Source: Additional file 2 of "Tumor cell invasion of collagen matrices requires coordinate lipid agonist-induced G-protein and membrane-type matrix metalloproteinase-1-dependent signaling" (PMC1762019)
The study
The authors place human tumour cell lines on flat collagen-coated surfaces or on and inside three-dimensional type I collagen gels, and test what the lipids LPA and S1P, their receptors and matrix metalloproteinases (MMPs) do in cell movement.

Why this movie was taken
It belongs to a side-view time-lapse assay. HT1080 human fibrosarcoma cells are seeded on the surface of a 3.75 mg/ml collagen gel in a small glass casing, which is then laid horizontally so that the gel is seen from the side. The gel contains 1 µM LPA, and the medium contains 5 µM GM6001, a synthetic broad MMP inhibitor. Additional file 1 is the companion movie with LPA and no inhibitor. Single greyscale panel; no fluorescent marker is described for this assay. 10× magnification, one image every 10 min, 24 h in total; the cultures were kept for 48 h and the paper does not say which 24 h are shown. No clock, labels or scale bar in the frames.

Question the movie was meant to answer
With LPA in the gel and the MMP inhibitor in the medium, do the cells enter the collagen, and if so how far and how fast?

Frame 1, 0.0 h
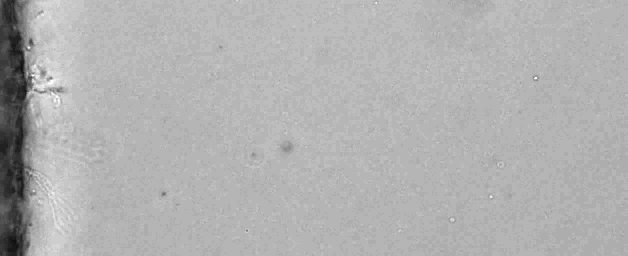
HT1080 fibrosarcoma cells lie on a dense mesh of type I collagen fibrils, here viewed edge-on, so that any cell entering the gel shows up in profile. The dark band is the cell-covered gel surface, and the even grey beyond it is collagen whose fibrils are too fine to resolve. LPA in the gel acts through G-protein-coupled receptors; in other cells these drive Rho-dependent contraction and, through Gi, Rac-dependent protrusion. HT1080 cells are known to open collagen with MMPs, notably MT1-MMP, which cuts fibrils at the cell surface. GM6001 blocks that cutting, so the experiment asks whether LPA can still bring cells in, presumably by squeezing through pores or pushing fibrils aside.

At the start, a few cells already appear to have entered the shallow gel: slender, phase-bright, sometimes branched profiles run inward from the surface, some straight and some curving, over probably one or two cell lengths. Some could be long protrusions from cells whose bodies remain at the surface, and the faintest are out of focus. The deeper collagen contains only scattered specks without cell shape. Because recording may have begun well after seeding, this early penetration gives no rate; later frames must show whether these cells advance, stall or retract.

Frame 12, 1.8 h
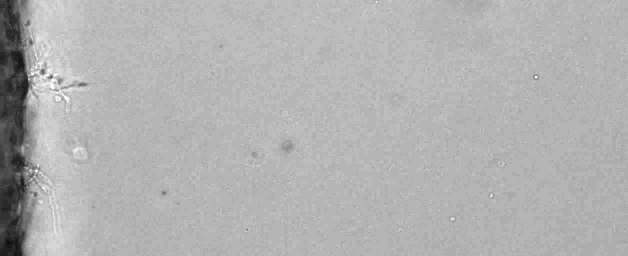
The cells are actively remodelling their shape in the shallow collagen, but the invasion front has not moved deeper overall. The faint profile noted earlier proves to be a whole, elongated cell within the gel. Its inner end reaches slightly deeper by 0.7 h while its trailing part shortens toward a round body there. After 1.3 h that round end itself drops back about one and a half cell diameters toward the surface, leaving a compact, bright cell by 1.8 h. Loss of front adhesion with Rho-driven cortical contraction could do this; rounding for mitosis or early death is also possible, and a later division or failure to respread would distinguish them.

Below it, one of two diverging processes withdraws abruptly after 1.5 h while the other persists. In the upper group, a slender process lengthens inward, mostly by 1.2 h. A lobed neighbour re-elongates and leaves a small, stationary round body beside it by 1.2–1.5 h, probably a piece of pinched-off cytoplasm. So cells protrude and change shape despite GM6001, but extension is offset by retraction, perhaps because uncut fibrils confine the cell bodies.

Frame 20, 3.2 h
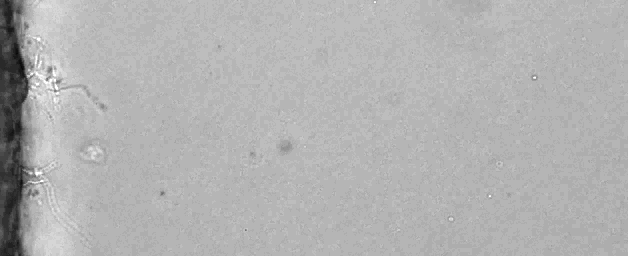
The cells now make net progress into the shallow collagen despite GM6001, mainly by extending thin processes. In the upper group, a straight process turns obliquely after 2.0 h, and its new distal stretch lengthens until the tip is about a quarter to a third deeper from the surface. The beaded swellings along it may be cytoplasm squeezed through successive narrow pores. A neighbouring side branch withdraws by 2.3 h, so the cells are probably testing several paths and keeping few. In the lower group, the persistent process shortens briefly, then curves inward and lengthens, while a short new branch emerges by 2.5 h.

The isolated round cell becomes two-lobed at 2.3–2.5 h, as in cytokinesis, but looks single at 3.0 h and irregular at 3.2 h. Daughters overlapping along the line of view or a blebbing, constricted cell would both fit, so division remains unproven. It shifts inward by roughly its own diameter. Early death is less likely but not excluded, since it has not respread.

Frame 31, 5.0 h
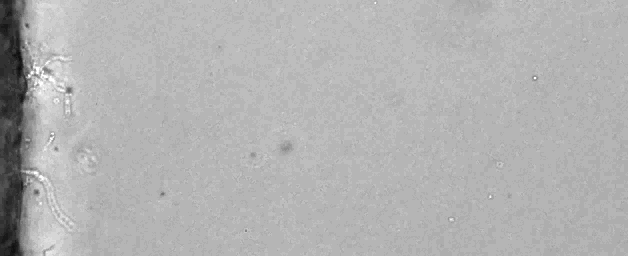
The invasion front falls back: the cells keep probing the shallow collagen under LPA and GM6001 but do not hold the depth gained by 3.2 h, so that progress was transient. In the upper group, the deepest process recoils. Its middle fades at 3.5 h, but by 3.7 h the process is continuous again, shorter and ending in a dense knob, and by 3.8 h only a stub is left. Loss of tip adhesion with actomyosin contraction would explain so fast a recoil. A second process, whose base has come free of the cluster by 4.0 h, tapers out roughly parallel to the surface by 4.3 h, then loses its thin tip by 4.7 h, leaving a blunt stub.

The lower cell withdraws its side branch by 4.3 h. The remaining process thickens into a parallel-sided column, perhaps as cytoplasm moves into the chosen track, but its tip recoils by 5.0 h. Between the groups, a small rod becomes distinct by 3.5 h, and changes direction by 4.7 h. Protrusion therefore works, while anchorage or passage of the cell body may be limiting.

The isolated cell slips back toward the surface after 3.8 h and becomes faint and granular, without separating daughters or respreading. Division now looks less likely; blebbing, early death or defocus remain possible.

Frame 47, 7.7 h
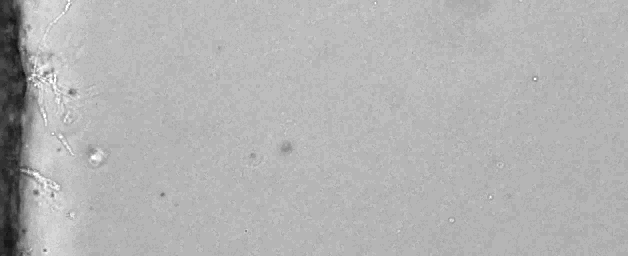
The cells keep probing under LPA and GM6001 but spend their extensions on new directions rather than depth. In the upper group, two processes, one forked at its tip, push inward to 5.8 h, then withdraw by 6.3 h. Protrusion and contraction machinery thus still work, while anchorage or room for the cell body probably fails. From 6.8 h the same group sends a long thin process nearly parallel to the surface, perhaps along an easier path between uncut fibrils.

On the far side of the lower cell, a slender profile does translocate. It leaves the surface, comes free by 5.7–6.0 h and lies more than one cell diameter deeper by 6.3 h. It then sheds a second rod, becomes compact and drifts toward the lower cell. So thin a body may be a motile fragment without a nucleus.

The lower column collapses toward the surface by 5.8 h. A new process then extends on a more direct inward course, branches by 7.2 h and partly shortens. The small rod between the groups bends after 6.3 h and straightens in a new direction, consistent with a polarity switch. The isolated cell shifts inward about half a diameter by 5.8 h, then stays round and brightens, fitting blebbing, death or focus drift. The deeper collagen stays uninvaded.

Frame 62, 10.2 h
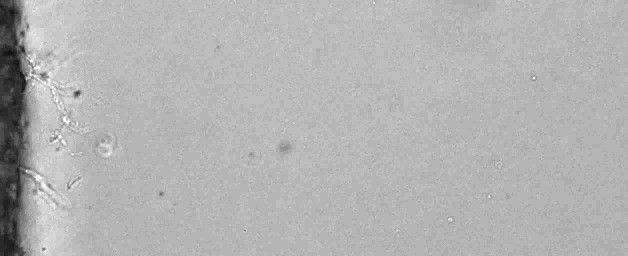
The cells push their processes further into the gel and then shed pieces of them, which move on by themselves despite GM6001. The deepest process of the upper group reaches about six cell diameters from the surface by 8.5–8.8 h, then shortens from 9.0 h, so the front gains no lasting depth. A second process, directed toward the small rod, lengthens to 8.5 h. Its rear comes free of the cluster by 9.0 h, and it shortens toward its front end into a crumpled body beside the rod by 10.2 h. Front anchorage followed by rear contraction, probably Rho-driven, would do this. The profile is much thinner than the isolated round cell, so it is probably a detached process and does not show that a nucleus can pass.

The lower cell does the same. The tip of one of its two near-parallel processes bends and swells by 9.7 h, hangs on a thin strand at 10.0 h, and lies free and slightly deeper by 10.2 h.

The neighbouring beaded process of the upper group breaks into round, bright bodies by 9.0 h, as in blebbing or strong constriction, and a continuous strand again reaches that site by 10.2 h. The rod sends a fine strand inward by 9.5 h, so it is alive. The isolated cell shifts about half a diameter inward, still round.

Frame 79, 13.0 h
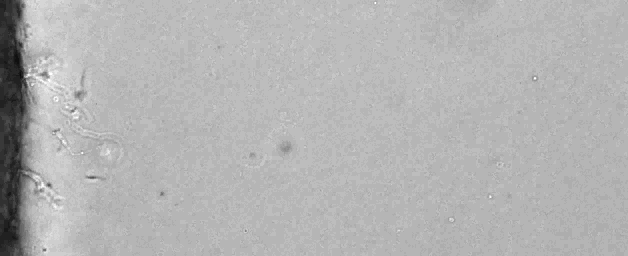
The invasion front now moves slightly deeper under GM6001, as two small bodies advance by stepwise contraction and protrusion. The profile shed by the lower cell is motile: it pulls its rear in, is compact by 11.2 h, and sends out a new inward extension by 12.0 h. It ends about one profile length deeper, then stalls. That sequence fits front anchorage and actomyosin-driven rear retraction. Its origin at a process tip and its small size favour a motile cell fragment.

In the upper group, the bright body at the end of the beaded process comes free of the cluster as its rear strand breaks into beads and is gone by 11.2 h. It shifts inward by about half the isolated cell's diameter. Its parallel-sided process lengthens inward past the isolated cell's near edge by 12.0 h and still holds at 13.0 h, unlike many earlier extensions. The crumpled body beside the rod dwindles, while a slender dark profile stretches from there past the bright body by 11.2 h and has left the rod by 12.0 h; it may be the same detached process re-extending. The rod keeps its place, but its fine inward strand retracts to a bead and re-forms by 13.0 h.

The lower cell shortens to blunt tips by 13.0 h. The isolated cell becomes broader and fainter without respreading; swelling, death or defocus remain possible. Deeper collagen remains uninvaded.

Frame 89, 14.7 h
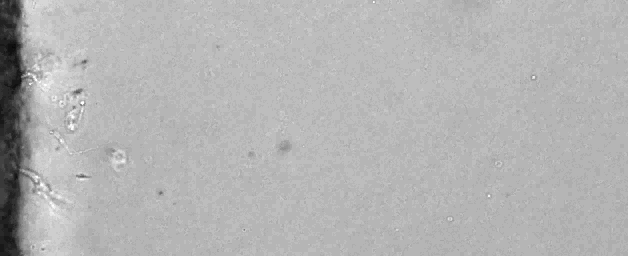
The invasion front loses its clearest advance as the cells withdraw or reverse direction under GM6001. The upper body's long process holds until 13.8 h, loses about half its length by 14.2 h and is gone by 14.5–14.7 h, leaving the body as an elongated, granular mass. Loss of tip adhesion plus actomyosin contraction would explain this rapid recoil. Meanwhile a thin hooked process appears at the body's deeper side by 14.2 h and runs alongside it. Nearer the deep edge of the group, a dark process that had grown parallel to the surface breaks from its base by 14.2 h and shrinks to a small remnant, so thin extensions are again being cut off.

The small motile fragment inward of the lower cell extends slightly toward the surface, then pulls in its inner end, giving back roughly half a body length. The rod's fine inward strand lengthens toward the isolated cell and thins near its base after 14.2 h, so protrusion continues there. The lower cell re-extends two tapered processes by 14.7 h.

The isolated cell shifts inward by about two thirds of a diameter, mostly before 13.8 h, and becomes lobed and textured. Bleb-driven movement fits, but passive displacement remains possible. Deeper collagen stays uninvaded.

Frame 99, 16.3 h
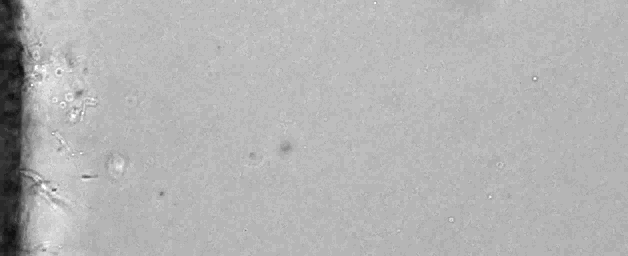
The cells continue to trade one protrusion for another under LPA and GM6001, and the front gains no lasting depth. The upper body sends out a new inward process by 15.0 h, which lengthens as parallel edges to 15.5–15.8 h, then shortens to a blunt, lobed end. It also sends a thin process toward the angled rod, but by 15.5 h only its far end remains, and that is gone by 16.0 h. Rear or tip retraction after poor anchorage would fit both.

The rod's fine inward strand, still continuous with its thicker part at 15.2–15.5 h, dwindles to beads by 16.3 h, as a failing thin extension would. More round bodies appear in the upper group and near the surface; blebs, shed fragments or dying cells are possible.

The lower cell's processes lengthen to about 16.0 h, then partly withdraw. The small spindle inward of it advances only slightly. The isolated cell broadens, fades and slides parallel to the surface without respreading, which weakens the case for active invasion and favours swelling, death or defocus.

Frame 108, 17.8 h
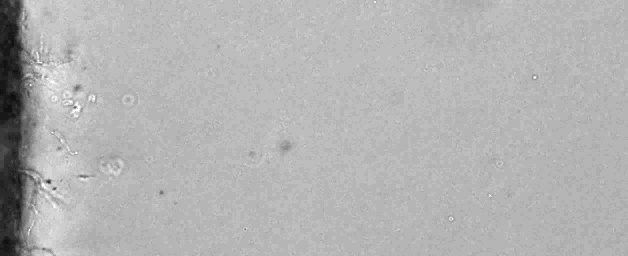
The cells keep generating fresh protrusions under GM6001, but the upper body fails to follow its own process inward. Its process thickens at the tip by 16.7 h and narrows to a strand behind a round end by 16.8–17.0 h. By 17.3 h the strand is gone, leaving the round end stranded while the body contracts into a compact, granular mass. Strong cortical contraction across a tight, uncut pore could pinch off an anchored tip; death by fragmentation would look similar. Some neighbouring round bodies may therefore be earlier remnants.

Nearer the surface, an inward process appears at 16.7 h and withdraws by 17.0 h, then several fine processes fan out by 17.7–17.8 h. The lower cell keeps its main tracks while a thin process appears beside it, nearly parallel to the surface. The small spindle briefly branches at 16.8–17.0 h, then becomes bipolar with no inward gain.

The isolated cell turns two-lobed by 17.8 h without spreading, fitting blebbing or death. A round body level with it sharpens, probably entering focus rather than advancing. Deeper collagen stays uninvaded.

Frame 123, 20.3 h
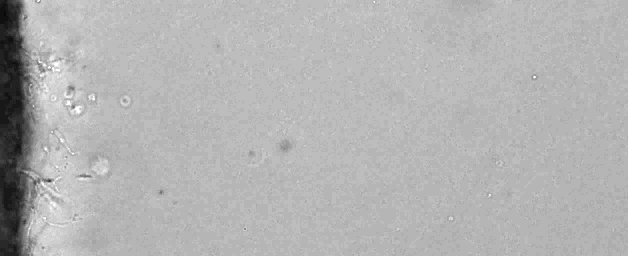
The lower cell region sends a fresh process inward under LPA and GM6001, but only its tip advances. A side branch emerges from the process lying along the surface by 18.3 h, lengthens to 19.0 h and curves more directly inward by 19.5 h. Its base thins and separates by 19.8 h, and a faint link shows again at 20.2 h. Meanwhile the tip gains about half a cell diameter, but the rear stays where it broke. Tip protrusion on a process that is being pinched off fits this better than movement of a cell body. Beside it, a short new branch sprouts by 20.2 h from a dark body at the end of the lower cell's track and forks by 20.3 h.

Closer to the surface, the upper fan sends out a longer process by 19.0 h, then collapses into a crumpled mass. The angled rod's inner strand re-forms by 19.0 h but beads again by 19.5 h; a second strand beside its outer end is mostly reduced to a round body by 20.3 h, consistent with failed thin extensions.

The contracted upper body stays rounded, favouring fragmentation or death. The isolated cell becomes one granular disc and drifts over half a diameter toward the surface, further weakening the case for invasion. The small spindle gains no depth, and the deeper collagen remains empty.

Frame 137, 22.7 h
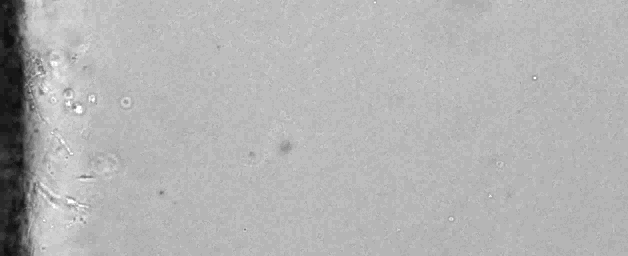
The lower group makes one of the clearest inward steps of the movie, despite GM6001, though the body that moves is small. The branch that sprouted beside the dark body at the track's end becomes a bright, beaded, elongated profile by 20.7 h. The dark body fades by 21.7–21.8 h as the profile's tip extends, perhaps because its material moves forward. By 22.7 h the rear has also moved in by over half the isolated cell's diameter, and the thin, lobed leader lies about one profile length deeper than at 21.0 h. Front anchorage and rear contraction fit this. The knobbly outline suggests cytoplasm squeezing through uncut pores, perhaps along an existing track; whether a nucleus is inside cannot be seen.

The slender profile left by the neighbouring side branch shortens to a small branched remnant by 20.7–21.2 h and stays put, as expected of a pinched-off process.

In the upper group, the inward extension collapses by 21.5 h. Nearby, a thin process then grows obliquely, nearly reaching the angled rod by 22.7 h. The contracted upper body rounds into a compact, very bright sphere by 22.7 h, favouring death. The isolated cell broadens into faint, overlapping rings without spreading, consistent with swelling, lysis or defocus. The spindle gains no net depth, and deeper collagen remains uninvaded.

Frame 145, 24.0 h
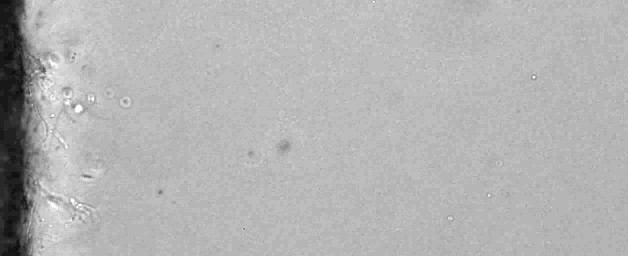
The lower group's advance stalls, as its leading profile goes on exploring from the front without bringing the body along under GM6001. The bright body rounds up by 22.8–23.3 h and barely moves. Its leader, already split in two at 22.8 h, lengthens by about a quarter of the profile's length, mostly by 23.5–23.7 h, and frays into three or more fine strands by 23.8–24.0 h. Protrusion therefore continues; poor traction or pores too narrow for the body may hold it back.

In the upper group, the oblique process reaches the angled rod's outer end by 23.2 h, then curves past it along the surface, so it probably was not joining the rod. A second fine strand links that end toward the round bodies by 23.8 h, and another runs just inward of them by 24.0 h. The bright upper sphere sends out nothing clearly its own. The isolated cell shrinks to a faint remnant, favouring lysis or defocus.

Over this 24 h, LPA-exposed cells remain motile and enter shallow collagen but do not sustain deep invasion. Attributing that to MMP inhibition requires the uninhibited companion.

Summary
LPA probably drives HT1080 protrusion and contraction through G-protein-coupled receptors, while GM6001 should block the collagen cutting that widens a path for the cell body. HT1080 cells are known to open such paths with MMPs, and under GM6001 the cell and nucleus must deform more to pass collagen pores [PMC6627020]. Cells or their processes were already in the shallow gel at 0 h. For 24 h they extended thin, sometimes beaded or branched processes, most of which withdrew within hours. Gains made by 3.2 h were lost by 5.0 h.

What did move inward was small. Slender profiles came free of the surface or of longer processes at 5.7–6.3, 9.0–10.2 and 10.0–10.2 h; the last crept about one profile length deeper by 12.0–13.0 h, then stalled. The upper body's longest process recoiled by 14.7 h, and by 17.3–17.8 h the body had contracted into a granular mass. A small profile of the lower group advanced at 20.7–22.7 h, then stalled with its leader still exploring at 24.0 h. Thus protrusion continued, while anchorage or passage of the cell body probably limited invasion. The isolated cell never respread and may have died, although focus may have changed.

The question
Cells enter collagen with LPA and GM6001, but only shallowly. The moving zone stays within about the outer 10–16% of the visible gel and lies at 12% at the end, as near the start. The deepest processes reach about six cell diameters, briefly. The clearest body movements take one to a few hours, cover about one profile length or less and are followed by stalls or reversals, so sustained inward speed is near zero. In Additional file 1, without inhibitor, the same measure moves steadily from about 10% to 67% of the gel in 24 h, roughly one cell diameter per hour, with thick cell bodies well inside. With TIMP-1, a poor inhibitor of MT1-MMP [PMC6359047], cells also go deep; with TIMP-3, known to block membrane-type MMPs, they gain no net depth. MMP inhibition is therefore the likely reason for the failure, and the pattern fits MT1-MMP without proving it. There is one movie per condition, and depth in micrometres, start time after seeding and cell numbers are unknown.

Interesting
1. *Shed and stranded pieces.* Process tips pinch off and then creep by themselves (lower cell, 9.7–12.0 h), while other round ends stay put; one left behind by 1.5 h is still there at 24.0 h. Contraction against an anchored tip in uncut pores may cut the process, leaving motile fragments without a nucleus, or the cells may be dying. Confidence is high for separation and low for cause. Membrane and nuclear labels, a caspase reporter, and looser gels would distinguish these.

2. *Repeated use of one entry route.* Lower-group processes repeatedly leave the surface at nearly the same place (5.0, 13.0, 17.8 h). Earlier protrusions may have displaced fibrils into a lasting track, or one cell may simply stay anchored there. Confidence is moderate for recurrence and low for a track. Collagen reflection imaging with single-cell tracking could test it.

3. *Turning along the surface.* Processes repeatedly run nearly parallel to the surface (6.8–7.7, 17.8, 23.2 h). Fibril alignment or weak inward LPA guidance could explain this. Confidence is moderate for the turning and low for either cause. Fibril imaging and reversed or uniform LPA would help.

